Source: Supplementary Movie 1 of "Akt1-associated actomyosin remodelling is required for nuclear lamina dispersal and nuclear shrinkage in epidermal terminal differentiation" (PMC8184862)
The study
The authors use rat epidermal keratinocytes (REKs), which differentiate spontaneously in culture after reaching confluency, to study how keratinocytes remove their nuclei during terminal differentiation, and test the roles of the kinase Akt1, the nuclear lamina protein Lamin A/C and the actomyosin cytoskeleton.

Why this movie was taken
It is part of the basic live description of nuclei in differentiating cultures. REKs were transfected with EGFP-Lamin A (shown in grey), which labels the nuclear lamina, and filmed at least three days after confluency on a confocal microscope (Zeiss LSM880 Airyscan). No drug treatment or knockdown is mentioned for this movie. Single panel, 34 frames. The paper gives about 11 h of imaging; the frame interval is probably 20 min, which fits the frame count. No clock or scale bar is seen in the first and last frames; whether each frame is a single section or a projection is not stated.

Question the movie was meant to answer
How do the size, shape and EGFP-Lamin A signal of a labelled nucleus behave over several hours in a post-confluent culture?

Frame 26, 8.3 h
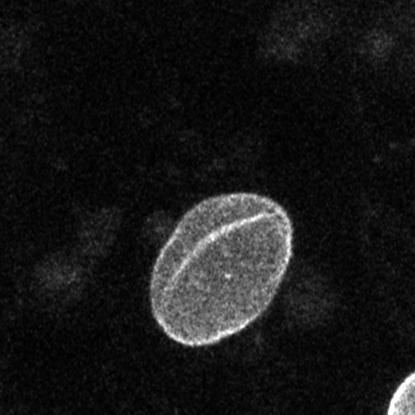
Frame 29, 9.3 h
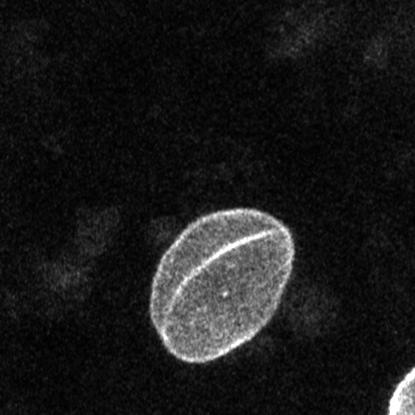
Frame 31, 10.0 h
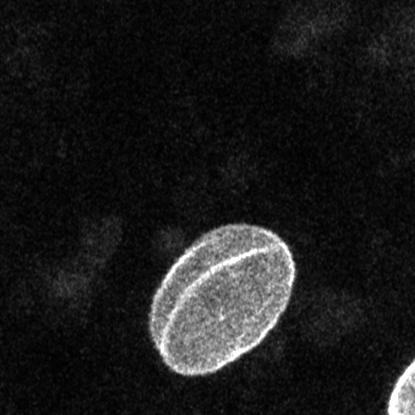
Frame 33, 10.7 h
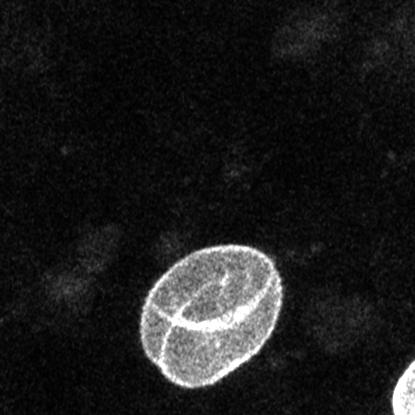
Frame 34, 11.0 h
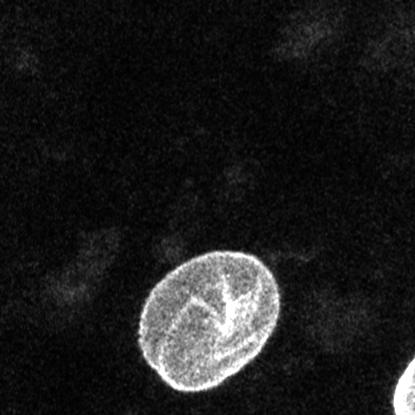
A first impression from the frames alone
Late fall in nuclear area accompanies rounding and rapid refolding, as the film ends. Seen: the outline is nearly steady to 9.7 h, then falls by about 12% by 11.0 h (my earlier estimate). The nucleus first becomes more slender and then rounder, while the folds are rebuilt. Inference: this may be the first stage of volume loss before nuclear removal, release from a flattening load so that the nucleus grows taller, or a sudden cytoskeletal contraction. It is much milder than the collapse in the companion movie and only returns the nucleus to its starting area. The film ends while the change is under way, so its outcome is unknown.

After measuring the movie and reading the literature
Nucleus shrinks in outline, refolds as film ends
In the last 80 minutes one lamin-labelled skin-cell nucleus loses about a tenth of its outline area, becomes rounder and rearranges its envelope folds; without height or volume data this could be ordinary reshaping, a shift of focus or an early stage of shrinkage, and it is a single unfinished event.

This report concerns one nucleus and one event, and the tests that would explain it (height, volume, DNA label, later fate) cannot be run on the film. The area fall itself is well supported; its meaning is not.

The movie is the paper's example of a nucleus that does not shrink. Over the last four frame intervals, about 80 minutes at the probable 20-min spacing, its outline falls 11.5% by contour tracing, with the same ratio at three thresholds. Against the average of frames 26-29 the fall is 9.5%. The first step, -5.8%, is about four times the usual scatter.

The earlier history was less flat than reported: the nucleus grew 16% in the first six hours, elongated over frames 17-30, and ended at its starting area. The late fall has two phases. First both axes shorten; then, from frame 31, the long axis shortens while the short one recovers, so the nucleus rounds up. The fold pattern is stable until frame 31 and is rebuilt over frames 32-34, after the largest area step.

Rounding with stored surplus lamina is the simplest account, at about 50%. It suits the folds, the smooth contour and the return to starting area, and the same pairing of smaller area with wrinkles is known from live epithelial cells and explained by excess lamina area. It is weaker for the first step, where both axes shorten.

Early shrinkage remains possible. Movie 2's single collapsing nucleus had no long fold and dimmed before an abrupt 35% and then 52% fall. However, its core/rim ratio rose beforehand, as it does here, so that measure counts for this rival rather than against it. Some double-labelled nuclei decline gradually, and cornifying nuclei can narrow in xy while extending in z. A focal shift or tilt is also possible; the edge stays sharp, but the rising interior signal fits it.

Movie 2's upper neighbour appears to refold without area loss, but it is cropped and my correlation measure could not confirm this.

The paper plots many area traces, several varying by 10-40% without collapse, but does not describe folds or this late change. What is left as new is a single unperturbed keratinocyte case of a known behaviour, with area loss leading the refolding. A longer z-stack recording with a DNA label would decide.

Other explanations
1. Early volume loss before removal, about 20%. For: the first step shortens both axes; some double-labelled nuclei decline gradually in Supp. Fig. S3D; cornifying granular-cell nuclei shrink in xy while expanding in z (PMC7099034); and the core/rim ratio rose from about 0.72 to 0.88 in Movie 2 BEFORE its collapse, as it rises here (0.69 to 0.78 late, 0.42 to 0.78 overall), so a rising ratio does not argue against this rival. Against, from 1 collapsing nucleus: it had only short faint streaks and no long fold before collapse, it dimmed before collapse while ours brightened, and its slow drift was 4% from peak over about four hours rather than 6% in one frame followed by 2% steps.
2. Focal shift, tilt or rolling of the nucleus, about 20%. For: rising core/rim ratio; dim bodies at left fade (6.4 to 3.9); both axes shorten at the first step; sectioning mode not stated. Against: edge stays sharp (3.0-3.5 px); the paper measures maximum cross-sectional area; folds appear to cross, suggesting a projection (by eye). The nucleus at the corner cannot serve as control.
3. Active actomyosin contraction, about 10%. No actin label or drug here; untested.
Segmentation, bleaching and saturation are unlikely: three thresholds agree, signal rises, saturated pixels at most 4.3%.

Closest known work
Nearest: PMC13650492 (opened). Same: live lamin B1 imaging; nuclear area falls as wrinkles appear during rounding, reversible on respreading, and wrinkles come and go in untreated cultures. Differs: MCF10A and RPE1, area falls mostly drug or trypsin driven. Left as new: one unperturbed post-confluent rat keratinocyte nucleus, in which the area step comes before the refolding.
PMC10308086 (opened): excess lamina area stored as folds at constant volume and surface; model, not keratinocytes.
PMC7099034 (opened): granular cells and nuclei expand in z, and nuclei shrink in xy, at cornification; DNA dye, no lamina folds.
PMC8184862 (source, opened): abrupt collapse and area traces; does not describe folds or this late fall.
PMC12910434, PMC9376816 (abstract openings only): nuclear drop model.

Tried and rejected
First Otsu segmentation merged dim neighbours in frames 1-16 (solidity 0.91-0.95); replaced by contour tracing. A ridge-based fold-length measure missed the obvious folds of frames 33-34 and was discarded. Pattern correlation in Movie 2's neighbour is low throughout, including when it is dim and cropped, so it gives no support for refolding there; that rests on eye only. My earlier claims that the loss is on the long axis only, and that the rising core/rim ratio separates this from Movie 2's collapse, failed on checking and are withdrawn; nor are the axes decisive, since the collapse shortens both axes by about a fifth at its first step. The corner nucleus is cut by the frame edge and its rim saturates. Global gain drift was rejected: in Movie 2 one neighbour brightens about 8-fold (with saturation) while another stays flat.

